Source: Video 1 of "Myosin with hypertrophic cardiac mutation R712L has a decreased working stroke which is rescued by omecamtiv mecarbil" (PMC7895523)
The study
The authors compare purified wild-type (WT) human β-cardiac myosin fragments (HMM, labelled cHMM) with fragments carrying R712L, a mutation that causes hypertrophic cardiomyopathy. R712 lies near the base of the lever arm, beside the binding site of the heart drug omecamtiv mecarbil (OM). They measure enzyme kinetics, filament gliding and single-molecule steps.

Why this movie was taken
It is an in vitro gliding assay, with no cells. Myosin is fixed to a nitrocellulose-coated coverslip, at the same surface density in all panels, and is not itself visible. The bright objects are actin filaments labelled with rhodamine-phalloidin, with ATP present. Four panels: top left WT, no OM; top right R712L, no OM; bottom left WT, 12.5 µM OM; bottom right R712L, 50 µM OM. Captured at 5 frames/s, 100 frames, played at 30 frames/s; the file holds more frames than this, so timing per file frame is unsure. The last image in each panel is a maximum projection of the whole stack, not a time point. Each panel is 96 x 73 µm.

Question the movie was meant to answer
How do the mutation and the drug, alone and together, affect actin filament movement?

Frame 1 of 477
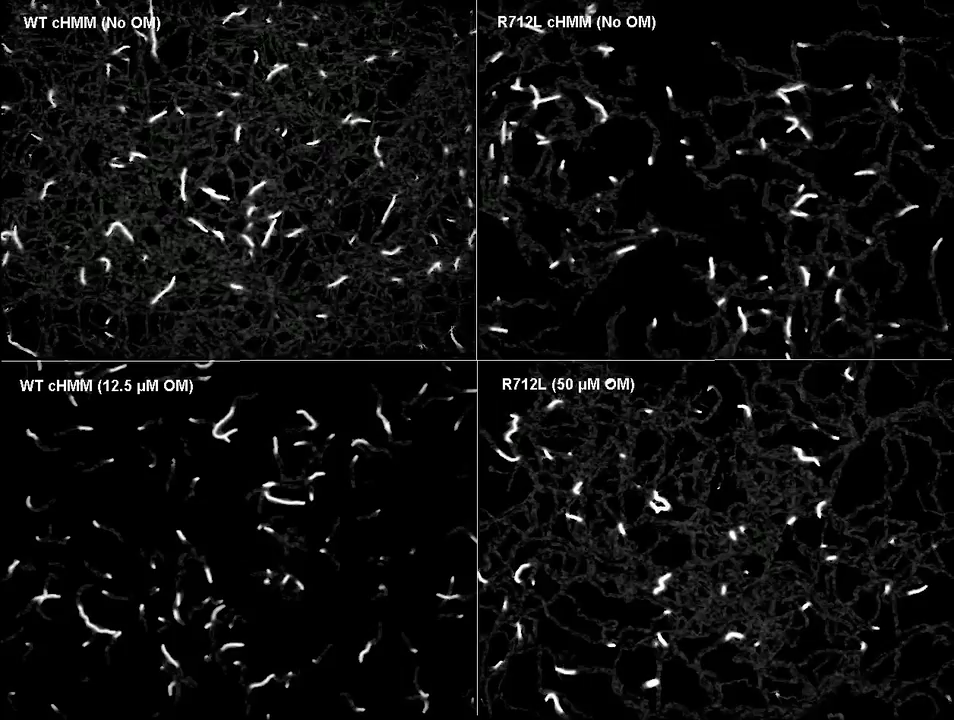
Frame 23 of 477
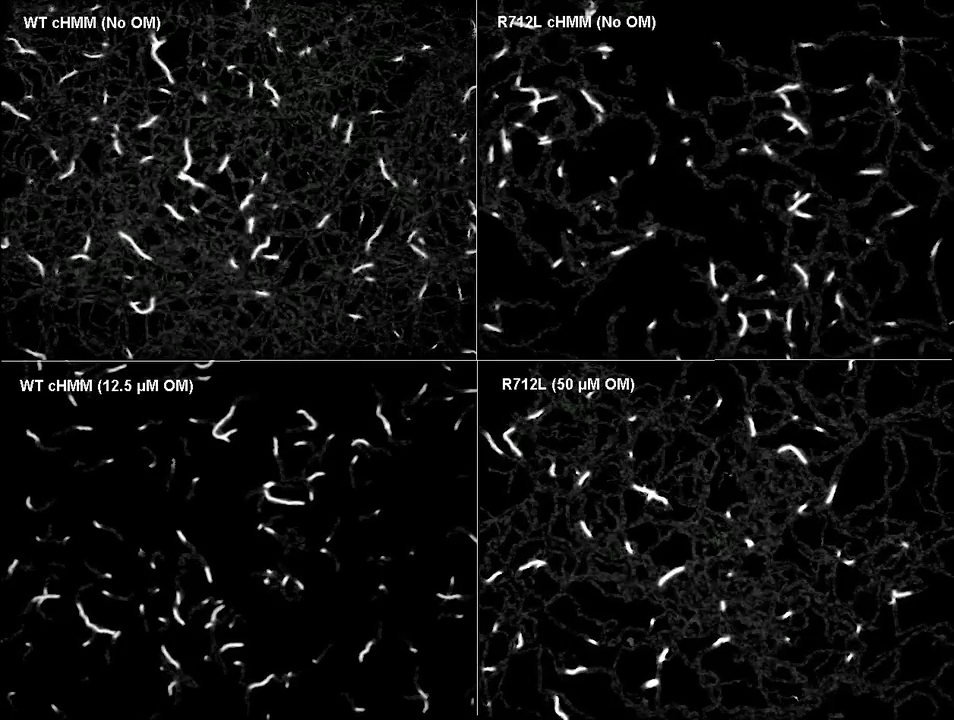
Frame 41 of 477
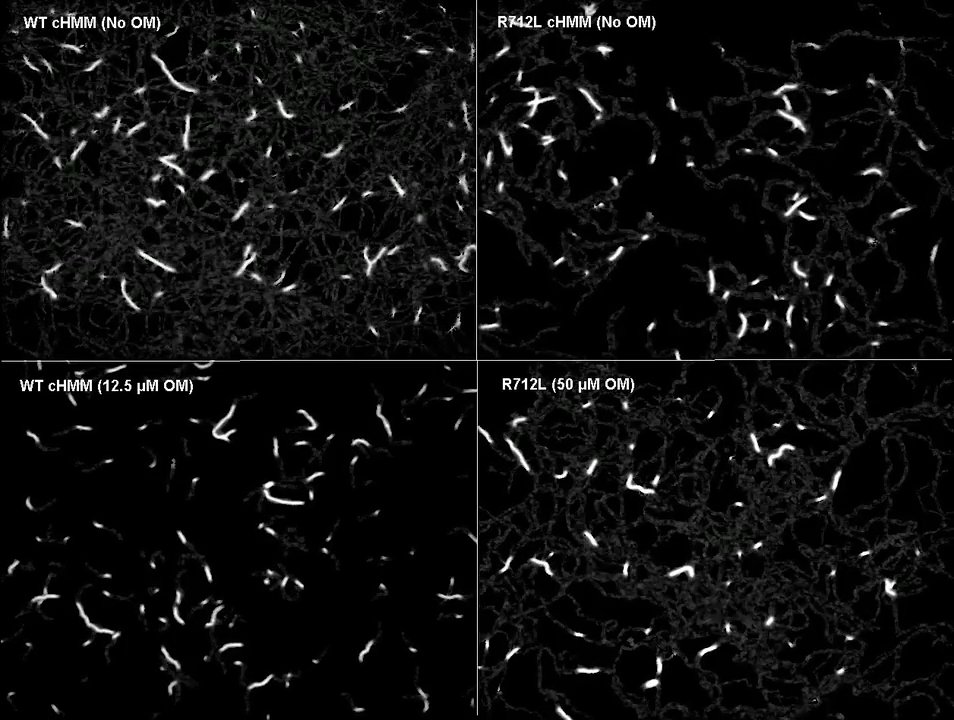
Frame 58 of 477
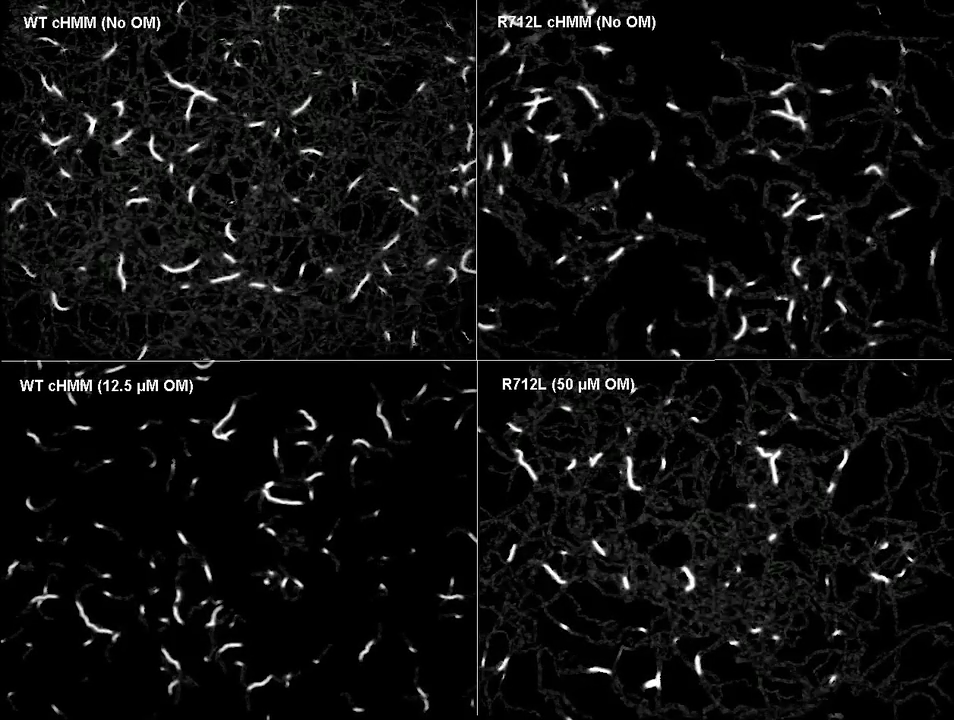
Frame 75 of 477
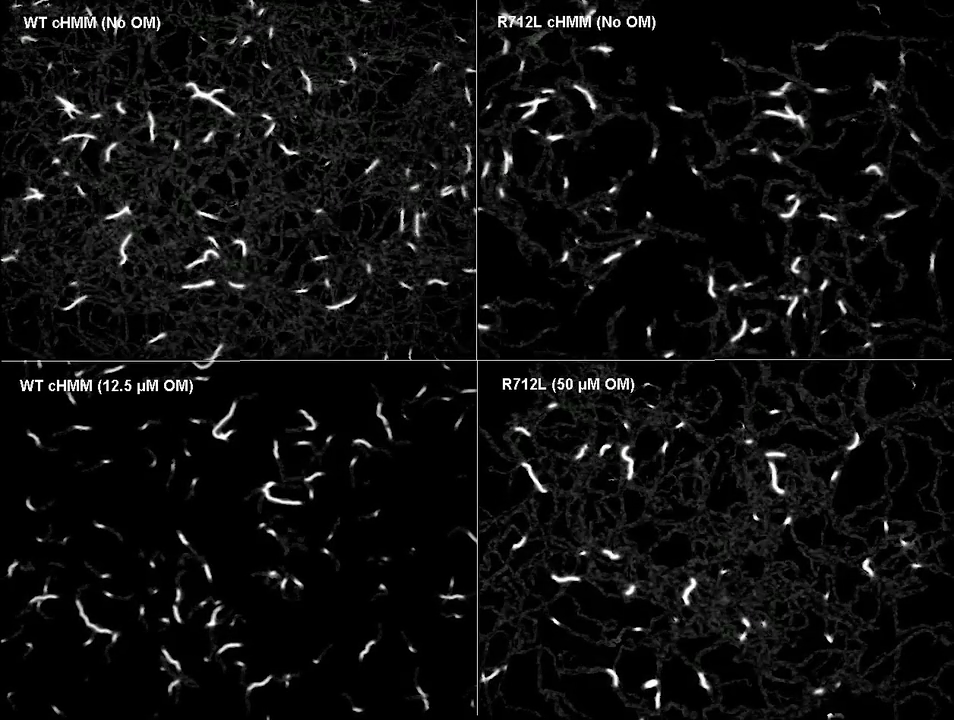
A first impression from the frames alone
OM-stalled wild-type actin still creeps axially in nearly every filament. The filaments look frozen from frame to frame, yet the projection shows traces longer than the filaments. My tracking notes give about 4-5 µm of axial travel over the movie, roughly 25-fold slower than drug-free wild type. Thermal drift should be sideways as well as axial, so this looks like a weak net motor drive. Inference: a minority of drug-free or fully stroking heads may pull against long-attached, stroke-suppressed heads. The alternative is a tiny residual stroke in every OM-bound head. The two models predict different motion: intermittent jumps for a minority of strokers, smooth creep for a uniform small stroke.

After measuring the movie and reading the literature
Drug-slowed heart myosin still moves actin steadily
With the heart drug omecamtiv mecarbil, normal heart myosin still slides actin filaments lengthwise about 25 times slower than usual (all 62 filaments that could be followed moved), a slow speed that the authors themselves report and sped the movie up to show.

Tests that could not be run come first: the movie has no ATP-free filaments, fixed marks, drug doses or second field, and the other videos are simulations. So motion can be confirmed, but cause and mechanism cannot.

The observation is right, and it is the paper's own result. With 12.5 µM omecamtiv mecarbil (OM), wild-type cardiac myosin still glides actin slowly. Of 77 filaments in the first frame, 62 could be followed, and all 62 advanced; 58 of 58 elongated ones moved along their axis, median 4.6 degrees off. Median speed is 0.0105 µm per file frame against 0.2595 without drug, 24.7-fold slower. Directions share no significant heading and fluctuations are uncorrelated. Stage drift cannot do this; polar motors can.

The legend says playback was sped up to show this movement and gives 0.06 µm/s; Table 1 gives 0.05 ± 0.01; Figure 4A plots the dose curve. Scaling to drug-free speed implies about 85-95 s of real time, more than the stated 100 frames at 5 per second (inference).

The interpretation is partly supported. A weak net motor drive is clear. Braking by drug-bound heads is already published: OM cuts the stroke from 5.4 to below 0.4 nm and lengthens attachment, and bound crossbridges were earlier proposed to load filaments slowed 15-20-fold.

The first reader expected jumps from a stroking minority and smooth creep from a uniform small stroke. The variance-derived step falls below the range of simulated 50 nm jumps in 28 of 40 tracks, including all 17 straightest. Against this, 12 of 40 do not, and 14 of 40 spend over 5% of windows slow. High values track lateral residual (r = 0.82), which points to bends and crossings, but real pauses there are not excluded. A long-pause test found almost none here, but almost none in the R712L panel either, so it does not count.

Even perfect smoothness would not decide between the models, because many heads hold each filament and single strokes are about 5 nm (inference). At the published 100 nM affinity under 1% of heads should be drug-free, and the dose curve looks flat at high drug (by eye). That leans towards a small residual stroke or a drug-insensitive subset; against the former, Woody 2018 states that drug-bound heads make no stroke.

The result is ordinary: a reported residual speed, independently confirmed, with a minor continuity measurement as the only addition. Precise gliding speeds across saturating doses, with a tighter limit on the drug-bound stroke, would decide the driver.

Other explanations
1. Stage or thermal drift, flow: under 1%. Against: mixed directions, axial in 58 of 58, uncorrelated fluctuations. Fixed marks could not be tested; none is visible.
2. Tracking or compression artefact: under 1%. Filaments vacate starting pixels, kymograph edges move, synthetic static filament reads zero.
3. Jumps of 50 nm or more as the general mode: about 5%. Against: 28 of 40 tracks, including all 17 straightest, fall below the simulated range. For: 12 of 40 do not, though mostly with large lateral residual.
4. Smooth drive by a drug-free minority against OM-bound heads: about 30%. Predicts continued slowing at higher OM; Figure 4A looks near plateau from a few to 100 µM (by eye).
5. Small residual stroke in OM-bound heads: about 45%. Fits the plateau; single-molecule work gives only an upper limit of 0.4 nm. Against: Woody 2018 states that OM-bound heads produce no power stroke.
6. Mixture, or a few heads unable to bind OM: about 20%. Same smooth motion, and a plateau; not testable here.

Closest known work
Nearest: PMC7895523 (source; opened, passages): same panel and same speed. Left as new: only a per-filament continuity measurement.
PMC4918383 (Winkelmann 2015; opened, passages): same assay; OM slows gliding 15-20-fold without stopping it, Ki 100 nM, explained by bound crossbridges imposing internal load. Differs: no continuity test in the passages read.
PMC6155018 (Woody 2018; opened, passages): OM cuts the stroke from 5.4 to under 0.4 nm and lengthens attachment 5-fold; its ensemble simulation accounts for gliding speed versus OM; assigns force to drug-free heads. Differs: average speeds, not single-filament fluctuations, in the passages read.
PMC12043640 (2025 model; opened, passages): reproduces the large velocity loss by strongly inhibiting the power stroke; no gliding-trace test of the two models found.

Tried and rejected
Common drift and synchronised fluctuation: not found. Slowing over the movie: none. Speed versus filament area: r = 0.38 in 32 tracks, weak and threshold-confounded, not pursued. The arc length in a check overstates path slightly, so smoothness was redone on a fitted cubic path. Rendered synthetic jumpers lost many runs to noise (3-7 of 12 survived), so 300-run position-level simulations with independent 0.03 µm noise were added; these do not model curvature or crossings. The long-pause test had no working positive control (1 of 41 in R712L), so it is not used as evidence. A check zero-motion tracks are mostly the panel label and were excluded.

